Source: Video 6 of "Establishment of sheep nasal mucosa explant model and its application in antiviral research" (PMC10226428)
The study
The authors cut 8 mm discs of nasal mucosa from healthy 6-month-old sheep, mainly from the inferior nasal concha, and culture them mucosal side up on transwell membranes at an air-liquid interface (37°C, 5% CO2, medium changed daily). They assess the condition of the explants over time in culture, then use them to study virus infection and nasal bacteria.

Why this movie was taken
It appears to belong to the set of light-microscope videos made to observe the cilia of explants at different culture times. The explant was folded so that the ciliated surface faces outward, and the folded edge was filmed. Transmitted light, no fluorescent marker, single panel. The file has no descriptive caption and the shown frames have no label, so the culture day is unsure; elsewhere the paper samples explants at 6 h and 1, 2, 3, 5, 7, 9 and 11 days. No infection or bacterial treatment is stated for these videos. 150 frames; frame interval and scale not given.

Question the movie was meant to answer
What is the state of the cilia at the explant surface at this culture time, and is any movement visible along the edge?

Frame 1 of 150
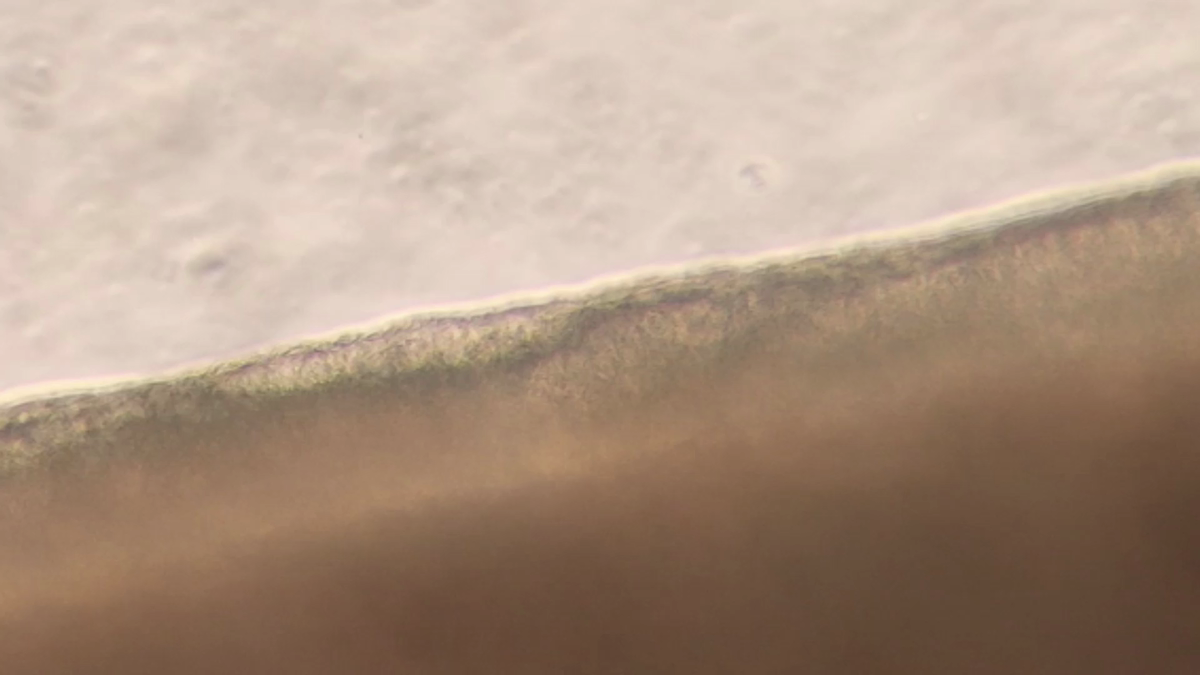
The tissue is sheep nasal mucosa folded so that its airway surface forms the outer edge. In healthy nose, this surface is a pseudostratified epithelium: ciliated columnar cells stand among mucus-secreting goblet cells, with basal cells beneath as the replacement reserve and a vascular, glandular lamina propria below. Each ciliated cell carries a dense tuft of motile cilia. Axonemal dyneins burn ATP to slide microtubule doublets and bend each cilium, normally many times per second, and neighbouring cilia beat slightly out of phase, so waves sweep mucus and trapped microbes along. Beating therefore tests whether cells kept in culture still have intact axonemes, energy supply and anchorage to the tissue.

Here the explant keeps a continuous border, with no obvious gap or sloughed sheet. A thin bright rim caps a finely textured band, probably the epithelium and its apical surface, while the thick stroma behind it blocks most of the light. Individual cilia are not resolved; the rim could be a packed ciliary layer, mucus, or partly refraction at the tissue edge. The surface looks structurally preserved, but a still frame cannot show whether cilia are present and beating. Flicker along the rim, or directed drift of particles beside it, would be the evidence to look for.

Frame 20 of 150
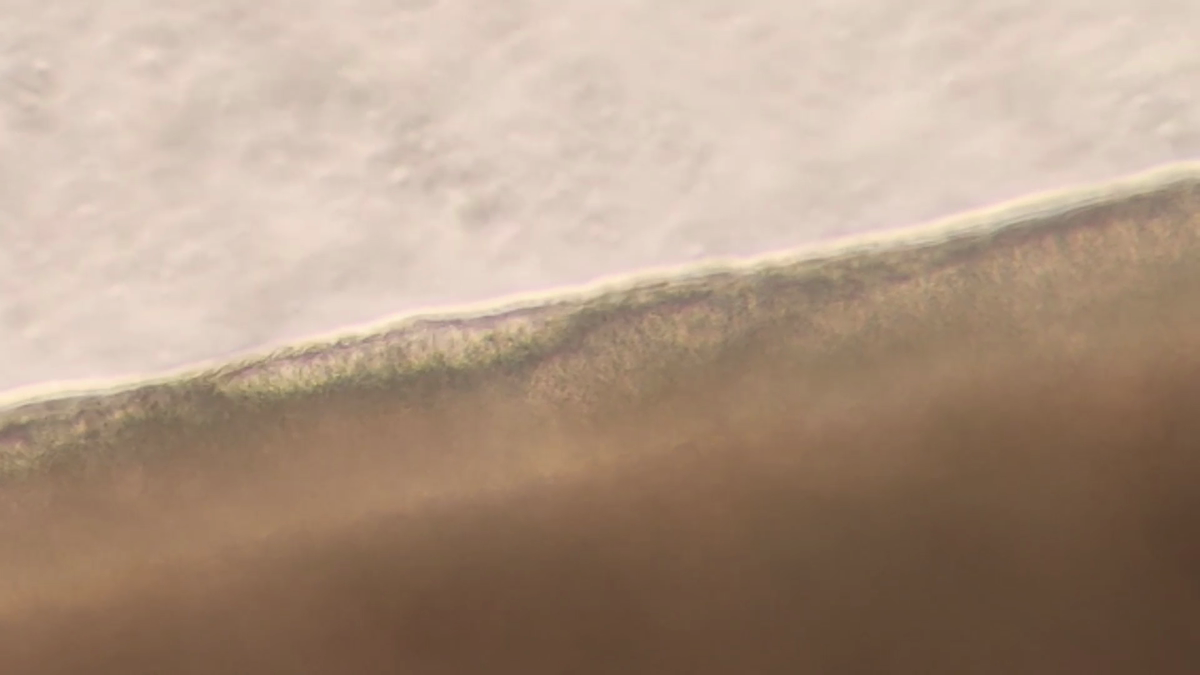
The cilia are probably beating here: along most of the mucosal edge the layer at the rim flickers rapidly. Its fine pattern changes from one frame to the next about five times more strongly than the fixed tissue texture behind, and it alternates rather than drifts. The flicker is much weaker along the stretch farthest downstream, though the border continues there, so camera shake or noise alone cannot explain it. Single strokes remain unresolved.

Fluid beside the explant moves in one direction, as a beating field would drive it. Two suspended particles, probably shed cells, mucus clumps or debris, travel the same way. The clearer one keeps nearly the same distance from the epithelium; the other moves outward to nearly twice its starting distance as it blurs. They slow and speed up in the same frames, which uneven frame timing would explain better than separate local pushes.

In ciliated airway, the power stroke pushes fluid harder than the recovery stroke, so cells aligned by planar polarity drive net flow. Convection could still add to this drift.

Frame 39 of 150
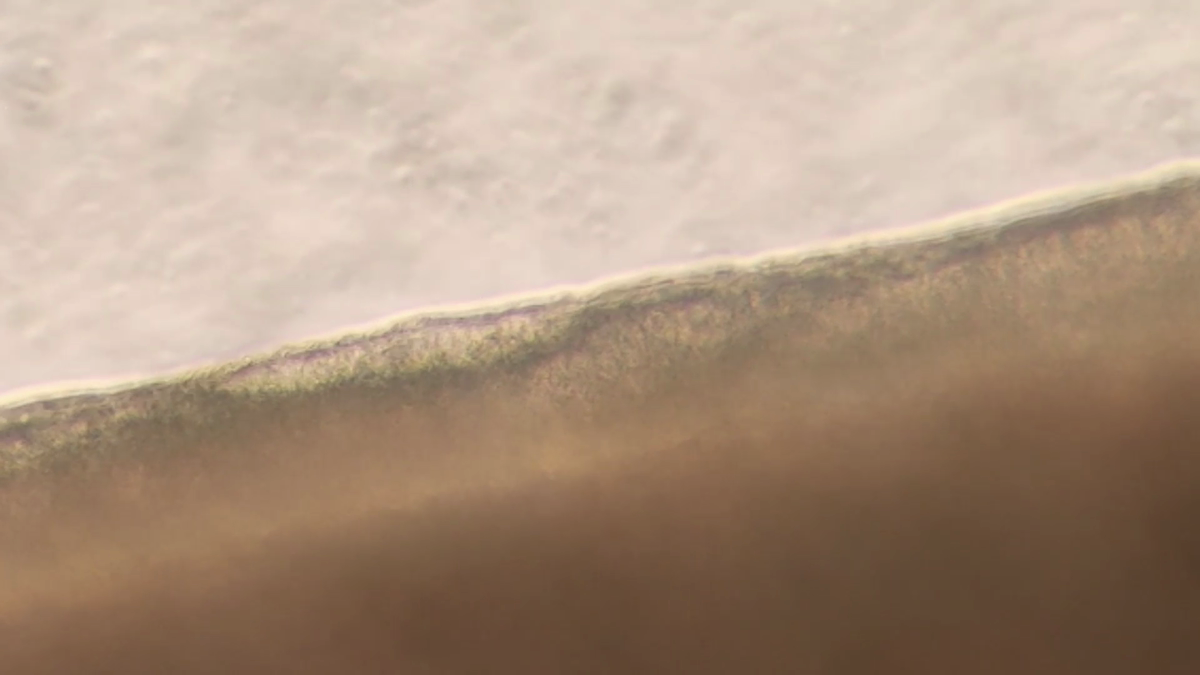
The fluid beside the mucosa keeps moving in the same direction, and it still carries the clearer particle of the first interval. The body now looks like a pair of blurred patches because it is going out of focus; it is one clump, probably a shed cell or mucus. It turns away from the epithelium, ends about twice as far out, and slows by roughly a third as it goes.

Cilia in airway epithelium are only several micrometres long, but viscous coupling lets a beating field drag fluid well beyond their tips, more weakly with distance. In open medium, without a confined mucus layer, that fluid can curve off the surface and recirculate. The slowing and the diverging path suit such a flow, but a change of depth within slow convection could give the same track.

The border stays continuous, and the rim keeps flickering as strongly as before along most of its length. No stroke or travelling wave can be followed, so beating is the likely reading, and its pattern is not resolved.

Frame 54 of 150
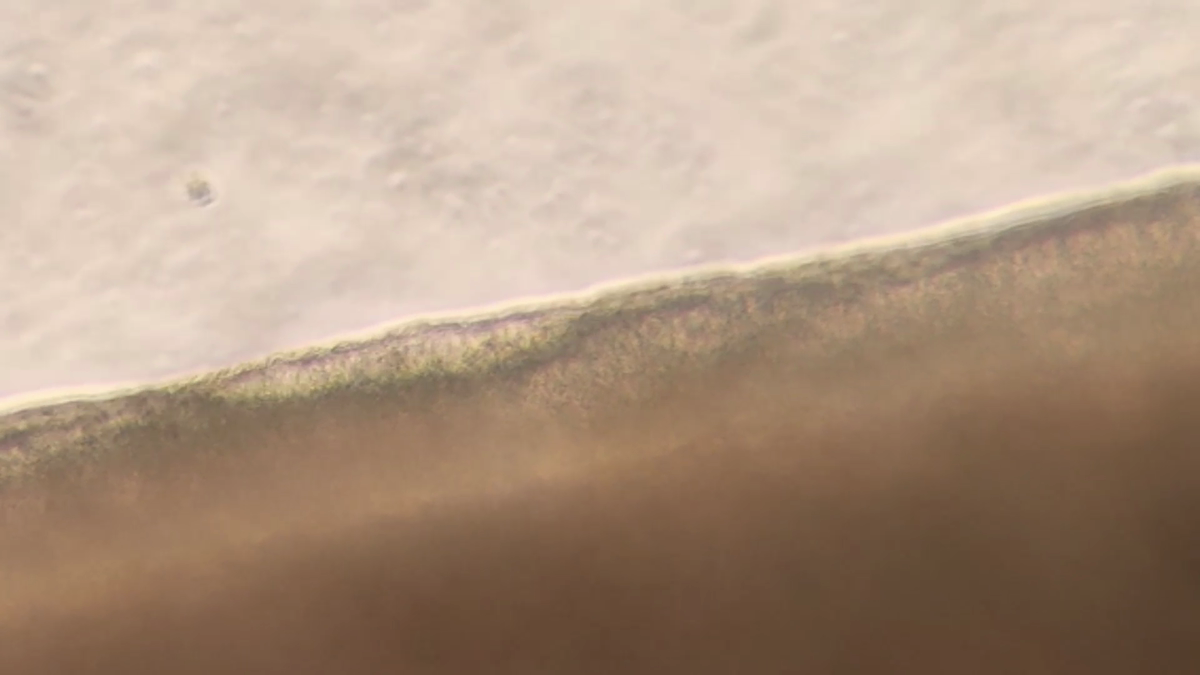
Fluid is still moving past the mucosa and carries a fresh clump into view. It enters upstream at a fairly quick pace, with moderate step-to-step variation, and moves from the epithelium to about a fifth farther away. The earlier blurred body meanwhile leaves outward. The clump's granular, lumpy outline suggests a shed cell or a mucus-bound cluster. Its shape varies between frames, probably from tumbling or drifting through focus, as shear near a surface turns suspended bodies. A detached ciliated cell could also swim by itself, but no cilia are visible on this one, and it follows the direction of the earlier particles.

The clump gives no sign of flow dying away after handling, though the interval is short. If cilia alone drove the flow from the wall, speed would be expected to fall with distance; this stretch of the path is too short to test that.

The border stays intact, and the ciliated rim continues its rapid frame-to-frame flicker. Individual strokes are still not traceable.

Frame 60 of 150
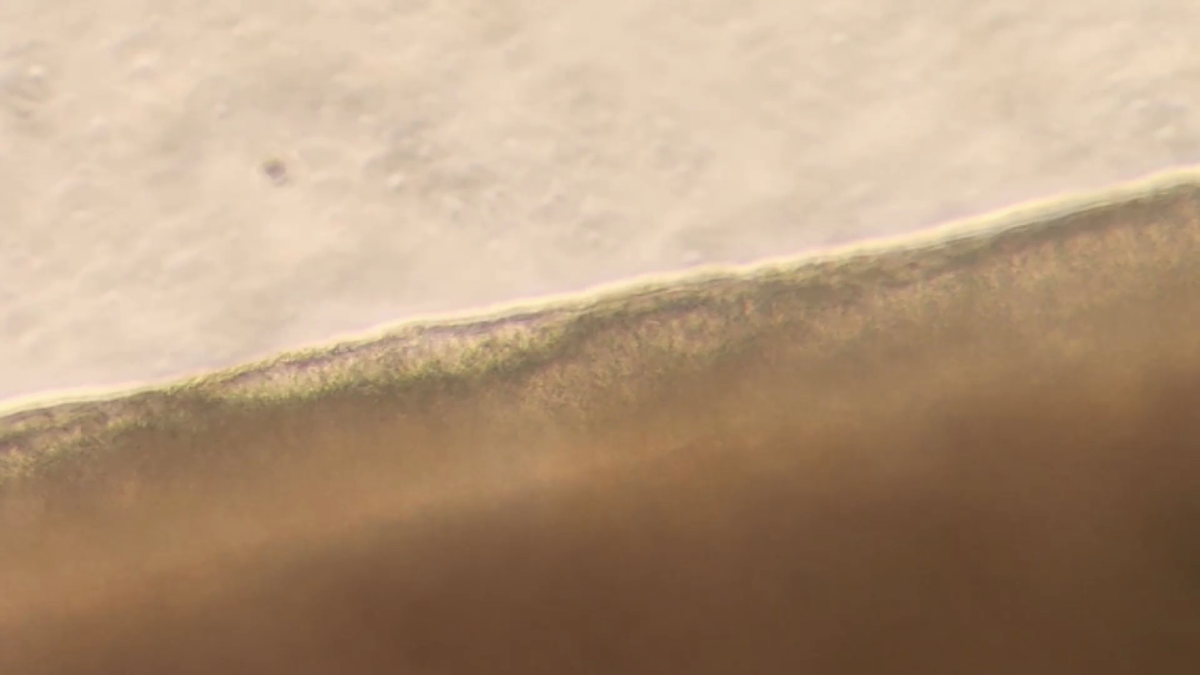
The fluid carries the clump the same way along the mucosa, but its motion looks unsteady: it speeds up midway, then nearly stalls, while staying about the same distance from the epithelium. The two first particles also halted and sped up together, so uneven frame timing is the simplest explanation of such a surge. A real pulse in the bulk fluid would look similar.

The ciliated rim does not pause with the clump: its rapid flicker continues at the same strength through the surge and the near stall. Stopping and restarting of the cilia is therefore an unlikely cause. In healthy airway, a well-coordinated ciliary field drives fairly steady mean flow, and viscosity smooths single beats at this distance.

The clump's outline becomes more compact and darker, which fits a change of depth or tumbling. Sinking or rising could also put it in slower flow. The epithelium remains continuous, and neither a single stroke nor a wave can be followed along it.

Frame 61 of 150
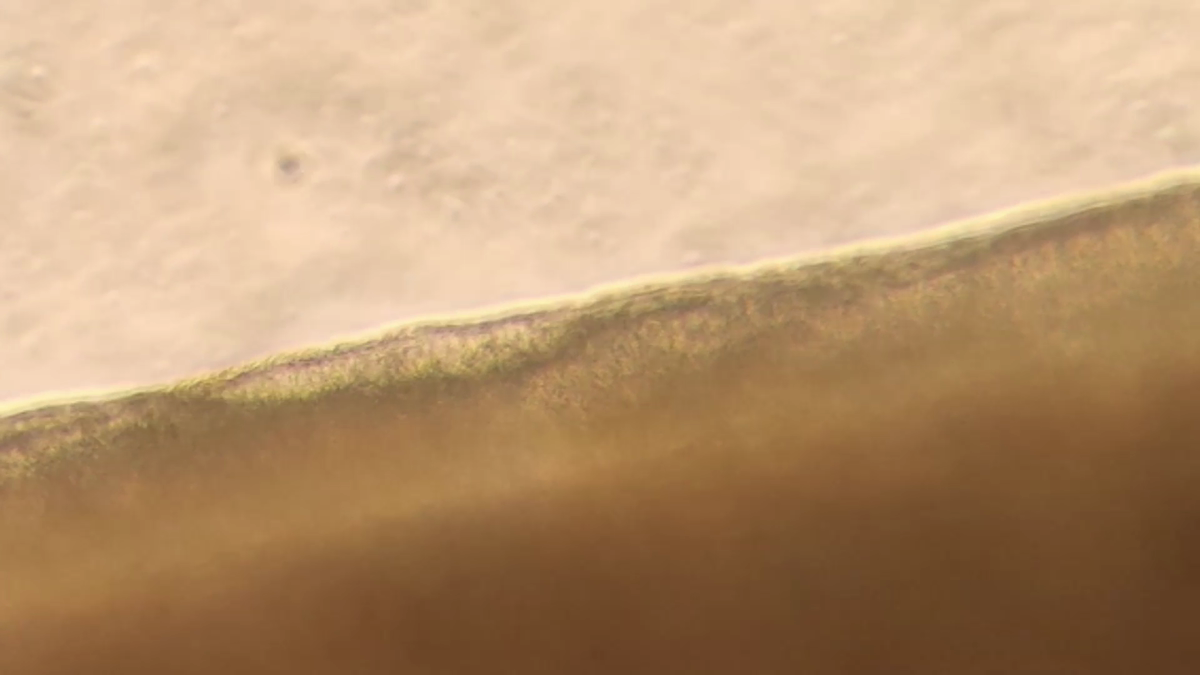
The fluid is still carrying the clump in the same direction along the mucosa. After its near stall, the clump moves a clear step in this single frame and stays about as far from the epithelium as before. A lasting snag on mucus or the dish is therefore less likely, and so is the idea that the flow had died away. The stop-and-go could come from patchy ciliary drive or from the clump changing depth, but uneven frame timing now looks at least as likely. One step cannot give a speed or separate ciliary flow from convection.

The epithelium stays continuous and does not shift. Its outer rim shows slightly clearer, fine oblique texture, which could be packed cilia or surface mucus, but no stroke can be followed. The whole field, including the cell-free fluid, becomes warmer in tone at once, so this is a camera adjustment rather than a tissue response.

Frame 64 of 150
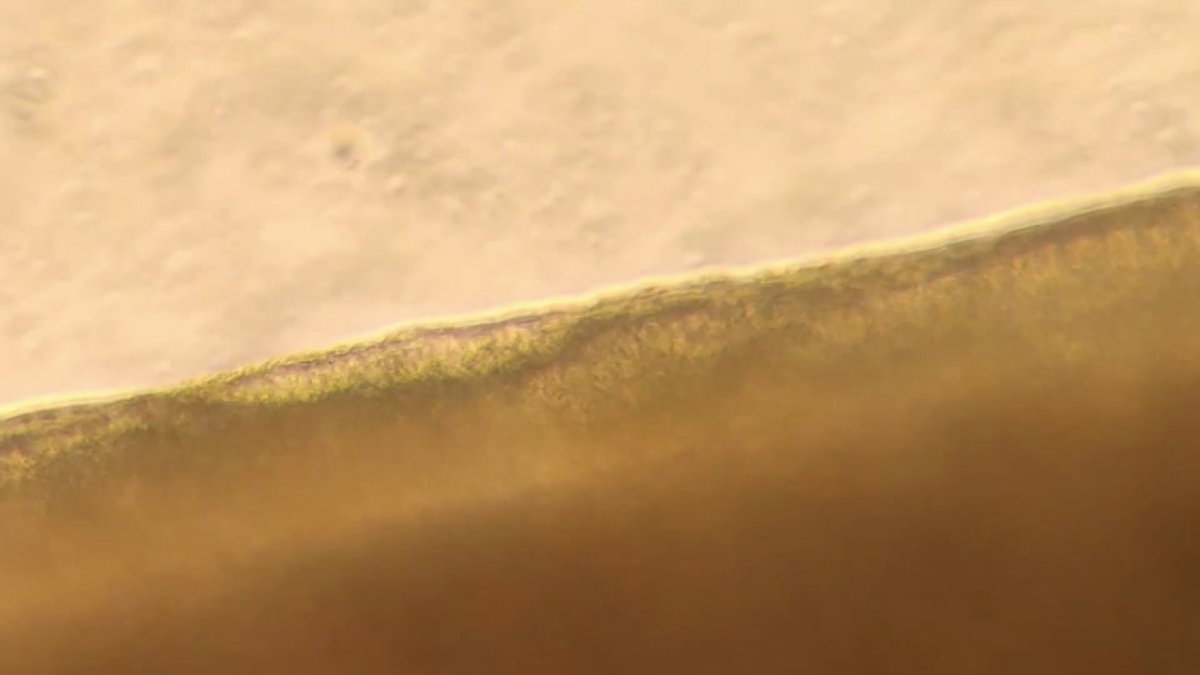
The fluid carries the clump on along the mucosa by similar steps in each frame, in the same direction and nearly parallel to the epithelium. The stall was therefore brief, and whatever drives the flow is still acting. A continuously beating ciliary field could supply this drive, with viscosity passing the motion outward, but slow convection would look much the same over so few frames.

The clump's dark core becomes fainter and less compact, with a brighter patch beside it. It is probably rotating or leaving the focal plane, as a shed cell or mucus cluster would in sheared fluid.

The epithelium stays anchored and continuous. Short oblique strands along its rim, probably leaning ciliary tufts, rearrange from frame to frame while the tissue behind keeps its pattern. Sheep tracheal cilia kept warm and humid beat about 13 times per second [PMC7966670], so at ordinary video rates each frame would catch a different phase, as seen here. No single stroke can be followed. The rim's deeper tint belongs to a field-wide camera shift.

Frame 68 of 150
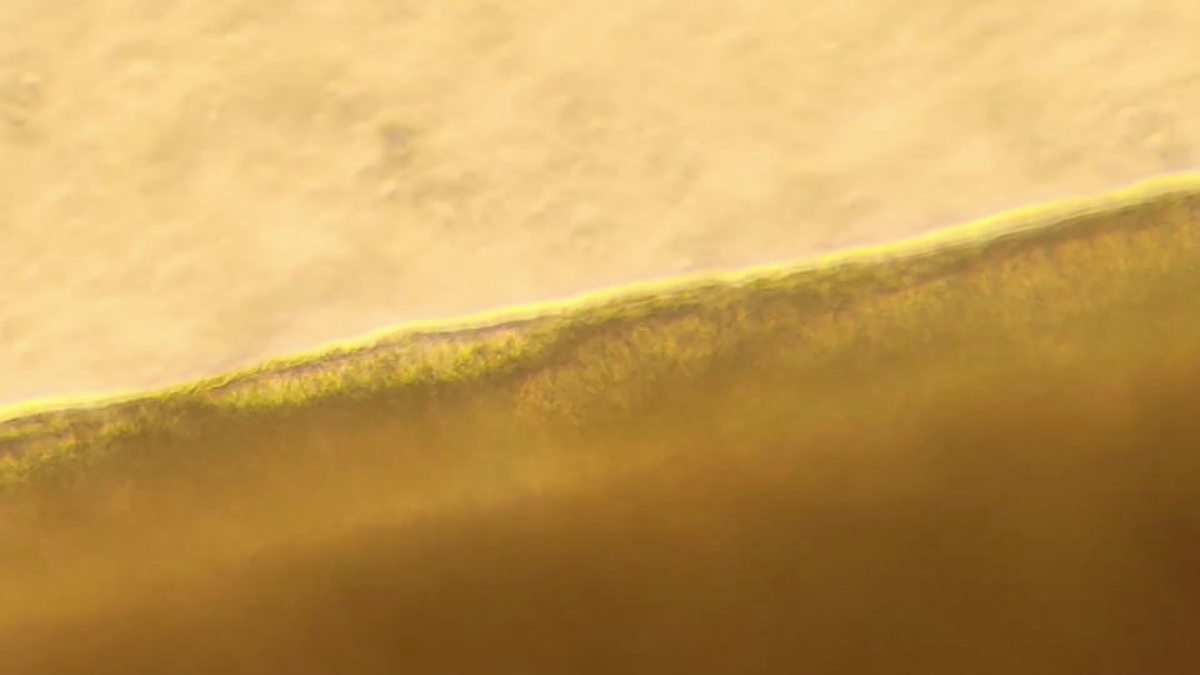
The fluid keeps carrying the clump the same way along the mucosa. Its steps look halting, but the whole field shifts during two of these frames; relative to the fixed background the clump advances in every frame, only moderately unevenly. The transport therefore continues, and the small remaining variation can be uneven frame timing. A regular beat would hardly show at this distance, because viscosity smooths pulses that recur many times per second.

The clump stays nearly parallel to the epithelium while its dark core fades into a diffuse grey patch. It is probably drifting out of focus, perhaps while turning; nothing shows it breaking apart.

The epithelium stays anchored and continuous. Fine texture running roughly across the band beneath the rim fits upright columnar cells, though their boundaries are unresolved. The oblique strands of the rim above it still rearrange in each frame, which fits beating ciliary tufts over stationary cell bodies. No stroke or travelling wave can be traced, and the stronger tint is still the field-wide camera shift.

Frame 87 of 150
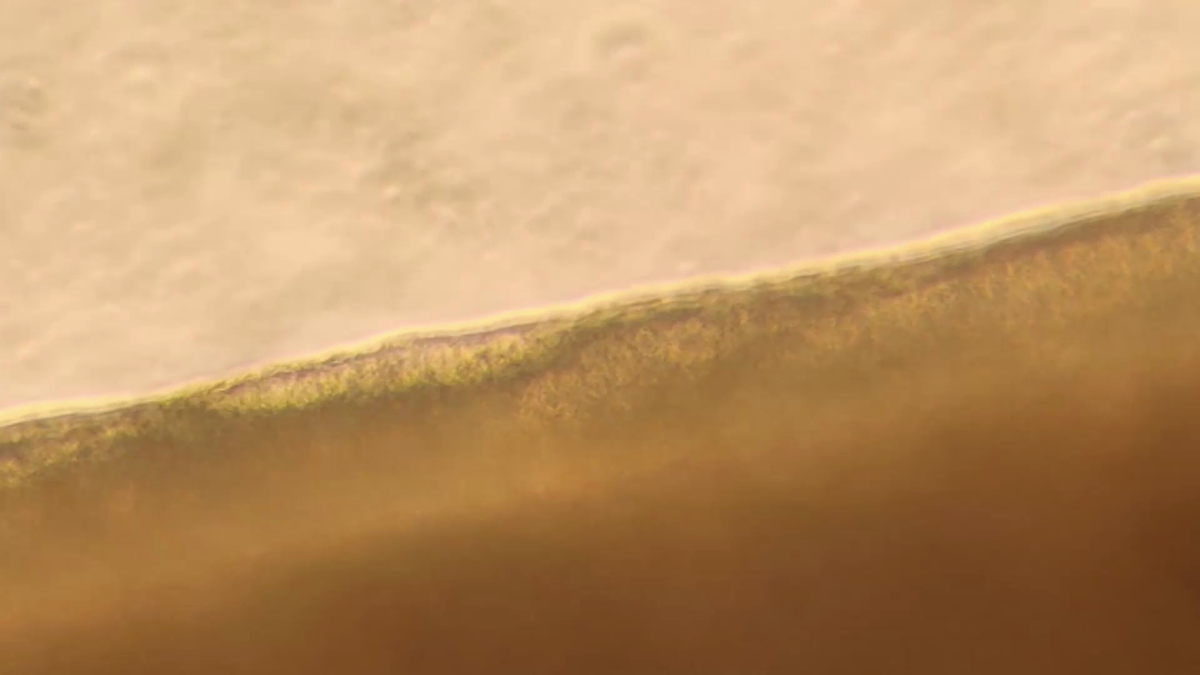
The fluid keeps carrying the clump along the mucosa, but the path now diverges clearly: the clump ends about a third farther from the epithelium than it began. Its average pace is even within this interval, yet about a third lower than when it entered nearer the surface. Brief near-stalls alternate with larger steps, as uneven frame timing would produce.

A ciliary field pushing on open medium drives the fluid near it hardest and can send it off the surface into a wider recirculating loop, so slowing on an outward path fits. Depth is unknown, and a faint, strongly defocused body downstream drifts obliquely outward several times more slowly, so the flow also differs between depths. Slow convection is not excluded.

The clump changes from a diffuse grey patch to a faint rounded outline with a paler centre. It is probably one body, perhaps a shed cell, changing focus or turning.

The epithelium stays continuous, and its rim flickers rapidly throughout. Tint shifts affect the whole field, so they do not report a ciliary change.

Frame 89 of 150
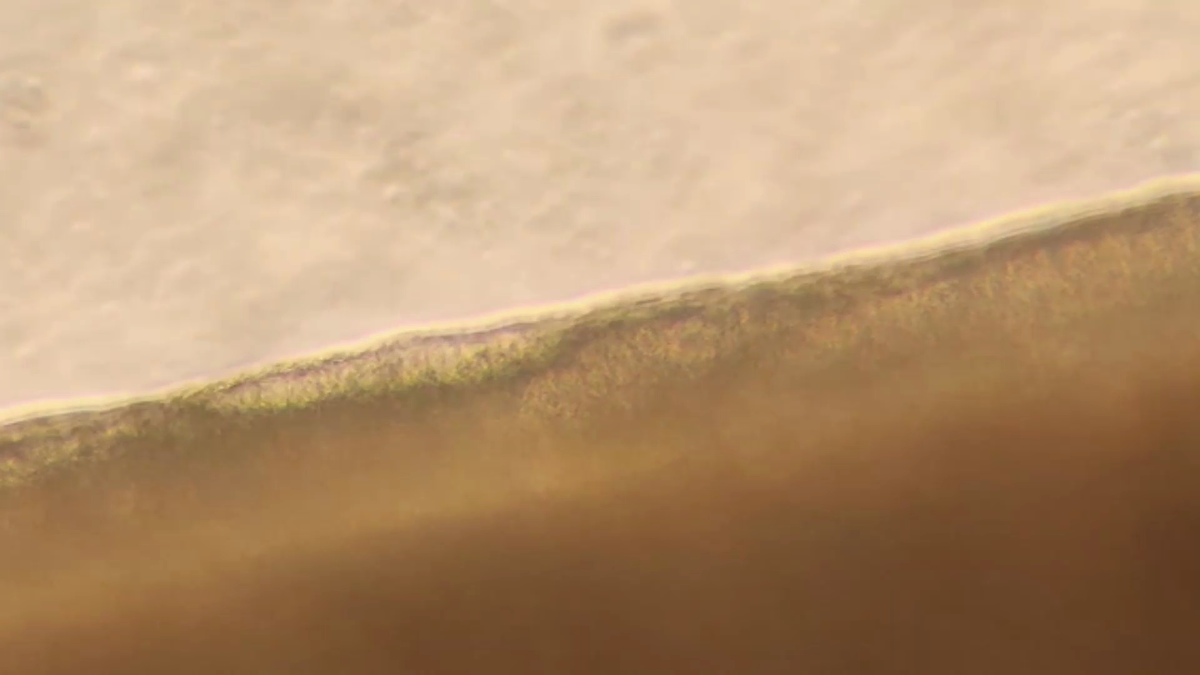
The fluid carries the faint clump onward and slightly farther from the epithelium, continuing the diverging path. A second, very faint body now travels the same way close outside the rim, so fluid is moving near the surface too, where ciliary drive should be strongest. Two frames cannot give a reliable speed for either body, and depth is unknown, so ciliary pumping and slow convection are still not separated.

The epithelium itself stays anchored and continuous, and the fine striping across the band beneath the rim keeps its place, as expected if it comes from upright columnar cells. The rim above it still changes its fine pattern between frames, much more than the tissue behind. That contrast suggests moving cilia on stationary cells, although the sampling is too sparse to show a stroke. The cooler tint appears in tissue and cell-free fluid together, so it is a camera shift, not a change in the cells.

